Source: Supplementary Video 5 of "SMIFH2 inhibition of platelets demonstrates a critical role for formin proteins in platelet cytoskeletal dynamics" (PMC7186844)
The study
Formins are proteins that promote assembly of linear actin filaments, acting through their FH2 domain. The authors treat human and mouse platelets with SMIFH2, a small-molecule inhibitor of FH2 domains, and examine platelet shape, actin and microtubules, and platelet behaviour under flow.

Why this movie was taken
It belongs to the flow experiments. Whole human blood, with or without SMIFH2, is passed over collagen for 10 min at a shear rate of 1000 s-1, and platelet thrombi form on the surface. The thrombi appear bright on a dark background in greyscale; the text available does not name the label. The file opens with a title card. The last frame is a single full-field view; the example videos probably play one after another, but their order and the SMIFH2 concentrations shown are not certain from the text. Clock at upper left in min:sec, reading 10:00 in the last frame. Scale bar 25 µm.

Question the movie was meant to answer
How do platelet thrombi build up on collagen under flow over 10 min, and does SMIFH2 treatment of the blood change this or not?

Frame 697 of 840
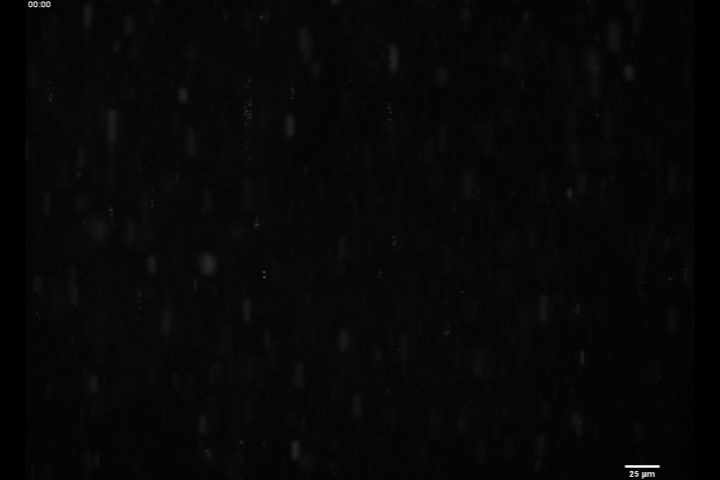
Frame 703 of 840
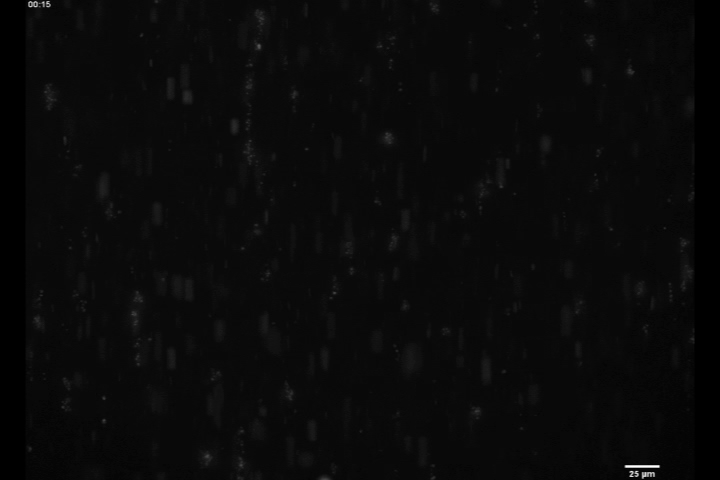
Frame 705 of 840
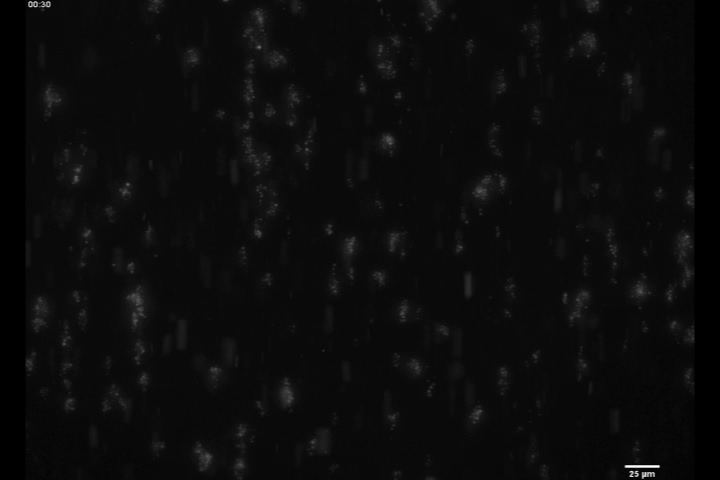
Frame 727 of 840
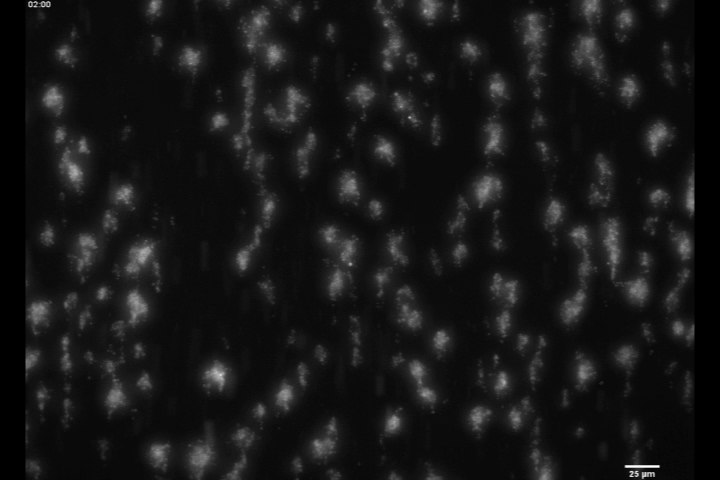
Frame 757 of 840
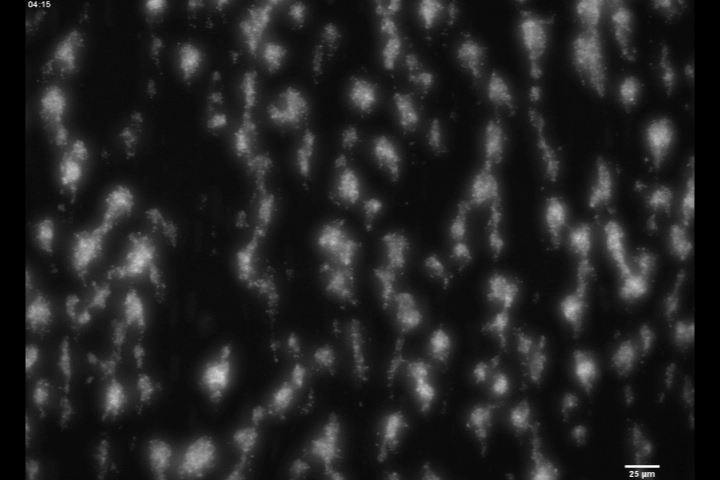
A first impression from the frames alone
Platelet row appears to swing sideways, across the flow, onto a neighbouring mound despite 50 µM SMIFH2. Seen: at 01:30 and 02:00 the row lies along the flow, and a separate mound sits to the side of its downstream tip. By 03:00 the upstream end is in the same place, but the downstream part slants into the mound. It looks displaced sideways by very roughly 8 to 10 µm, and the slant persists at 04:15. Inference: drag pushes along the flow and cannot easily move a row across it, so a sideways shift would point to pulling by platelet contacts (actomyosin) or retraction of a shared strand. Established: platelet aggregates contract through myosin IIA, and SMIFH2 at about this dose also inhibits that motor in purified assays. Persisting traction would therefore be informative about effective drug exposure. The alternative is that new platelets filled the diagonal gap while the old tip was lost or dimmed. The notes call this simple fusion.

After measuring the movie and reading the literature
Bridged platelet clumps pull together, even across flow
In blood flowing over collagen, a row of stuck platelets grows a bridge to a nearby clump and is then drawn sideways onto it; once clumps are bridged they nearly always move closer, with or without the drug, while unbridged ones do not do so reliably.

Untested first: no inhibitor of contraction, force or myosin readout exists in this file, and there is one field per dose. What follows shows movement; the motor is inferred.

The first reader saw a row of platelets, in blood given 50 µM SMIFH2, swing across the flow onto a neighbouring mound. The swing is real. One unbroken band bends sideways about 9 µm between 02:00 and 04:15 while its upstream end stays put; by 03:00 it had gone only about 5 µm, less than the reader thought. The tracked tip moves 7.4 µm sideways, and the mound 6.6 µm towards it. The row's texture matches at the displaced place and not at the old one. Drift is at most 0.2 px per step. Some patches higher in the row tracked poorly.

The reader's alternative, gap filling, is half right: a bridge of new signal crosses the gap first, and the row swings after it.

Is that general? Taken together, separate deposits lying side by side do not approach beyond chance (0 and 50 µM), which counts against a field-wide pull. But sorted by whether a bridge had just formed, and measured only afterwards, newly bridged pairs approached in 38/41, 27/31 and 44/46 cases at 0, 5 and 50 µM; unbridged pairs in 44/74, 32/59 and 70/127. Side by side, it was 38 of 42 against 84 of 154. Seven of nine bridged run-windows exceeded the shuffled control. Pairs overlap and brightening can bias tracking, so the counts are descriptive. The order bridge-then-approach was timed in one event only.

The hope of learning about drug exposure fails. Untreated blood behaves the same way, and the paper shows SMIFH2 losing its effect on spreading in platelet-rich plasma even at 50 µM (Figure S5C). Little active drug is the likeliest reason. Even free drug might spare traction: myosin ATPase is half inhibited near 50 µM, gliding only partly at 250 µM.

The paper measures coverage (Figure S5A,B,D,E), and I found no description of displacement. The nearest paper opened reports platelets pulling themselves together and fusing into clusters in fibrin clots without flow. Ono 2008, on a fibrin-independent contractile mechanism, is known here only by citation and may cover this. What is left is the cross-flow, bridge-dependent case on collagen: a new case of a known kind. Sparse labelling with and without blebbistatin, in repeated fields, would test the cause.

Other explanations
1. New platelets fill the gap while the old tip is lost. FOR: the bridge is new signal, the old tip site dims. AGAINST: displaced texture match, unbroken kymograph, mound moves too. True as first step; as whole explanation 0.08.
2. Flow bends a loose row. FOR: only the free end moves. AGAINST: cross-flow component, row and mound approach each other, opposite motions nearby, dependence on bridging. As sole cause 0.04. Direction of flow along the vertical axis was not established, so no claim of motion against flow.
3. Drift, focus, splice or display. Excluded for the swing; below 0.02. Images are probably maximum projections of 41-slice stacks; depth motion unseen.
4. Tracking bias from brightening centres. Could mimic compaction WITHIN a deposit (23/24, 62/71, 22/25 pairs closer early), and may add to bridged pairs; does not explain the row's 7-10 µm swing. Contribution to field-wide numbers not excluded, about 0.2.
5. Passive tightening (adhesive zipping, tether recoil, fibrin) instead of myosin: about 0.25. Blood was citrated, which makes fibrin less likely.
6. Active drug that spares traction. Not separable: NM2A ATPase IC50 about 50 µM, gliding only partly inhibited at 250 µM, cell retraction about half at about 50 µM.

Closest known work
Nearest opened: PMC5668372 (opened), platelet-driven contraction of fibrin clots. Same: platelets and small aggregates pull transversely, pull themselves closer and fuse into secondary clusters. Differs: fibrin network, no flow, no collagen-anchored deposits; its fibre pulling averaged 0.003 µm/s, whereas this row tip moved about 0.07 µm/s (different measures).
- PMC10877441 (opened): blebbistatin in human platelets; cites abolished thrombus contraction with preserved buildup. Differs: no tracking of deposits in the passages read.
- PMC7368055 (opened): scores thrombus contraction under flow, whole image only.
- PMC8121067 (opened): SMIFH2 inhibits myosins; NM2A ATPase IC50 about 50 µM.
- PMC3257114 (opened): review citing Ono et al., Blood 2008, a fibrin-independent platelet contractile mechanism in thrombus growth. Ono itself was not readable here and may already show this.
Left as new: cross-flow capture of one collagen-anchored deposit by another at 1000 s-1, with approach depending on bridging.

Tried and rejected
- My earlier wording that features across each field draw together (median pair strain -0.060, -0.047, -0.062 at 0, 5, 50 µM) mixed compaction within deposits with approach between them. Split apart, separate deposits as a whole: 30/48, 54/79, 53/83 closer early (0 µM median within the null), and 27/52, 3/8, 43/65 later (0 and 5 µM within the null). Claim narrowed to bridged pairs.
- Pairs joined by the end (19/20, 20/25, 31/34) are selected on outcome, hence circular; replaced by the test in a check.
- 5 and 50 µM dose trend: rejected; 5 µM starts with older thrombi.
- First field comparison lost most 0 µM tracks near 03:15-03:45; discarded.
- Script in a check returned nothing; rerun as a check.
- Flow direction from shape: inconclusive.
- Some top lateral movers were ambiguous or receding tails (0 µM (290,271), (81,274)), so individual swings per dose were not counted.

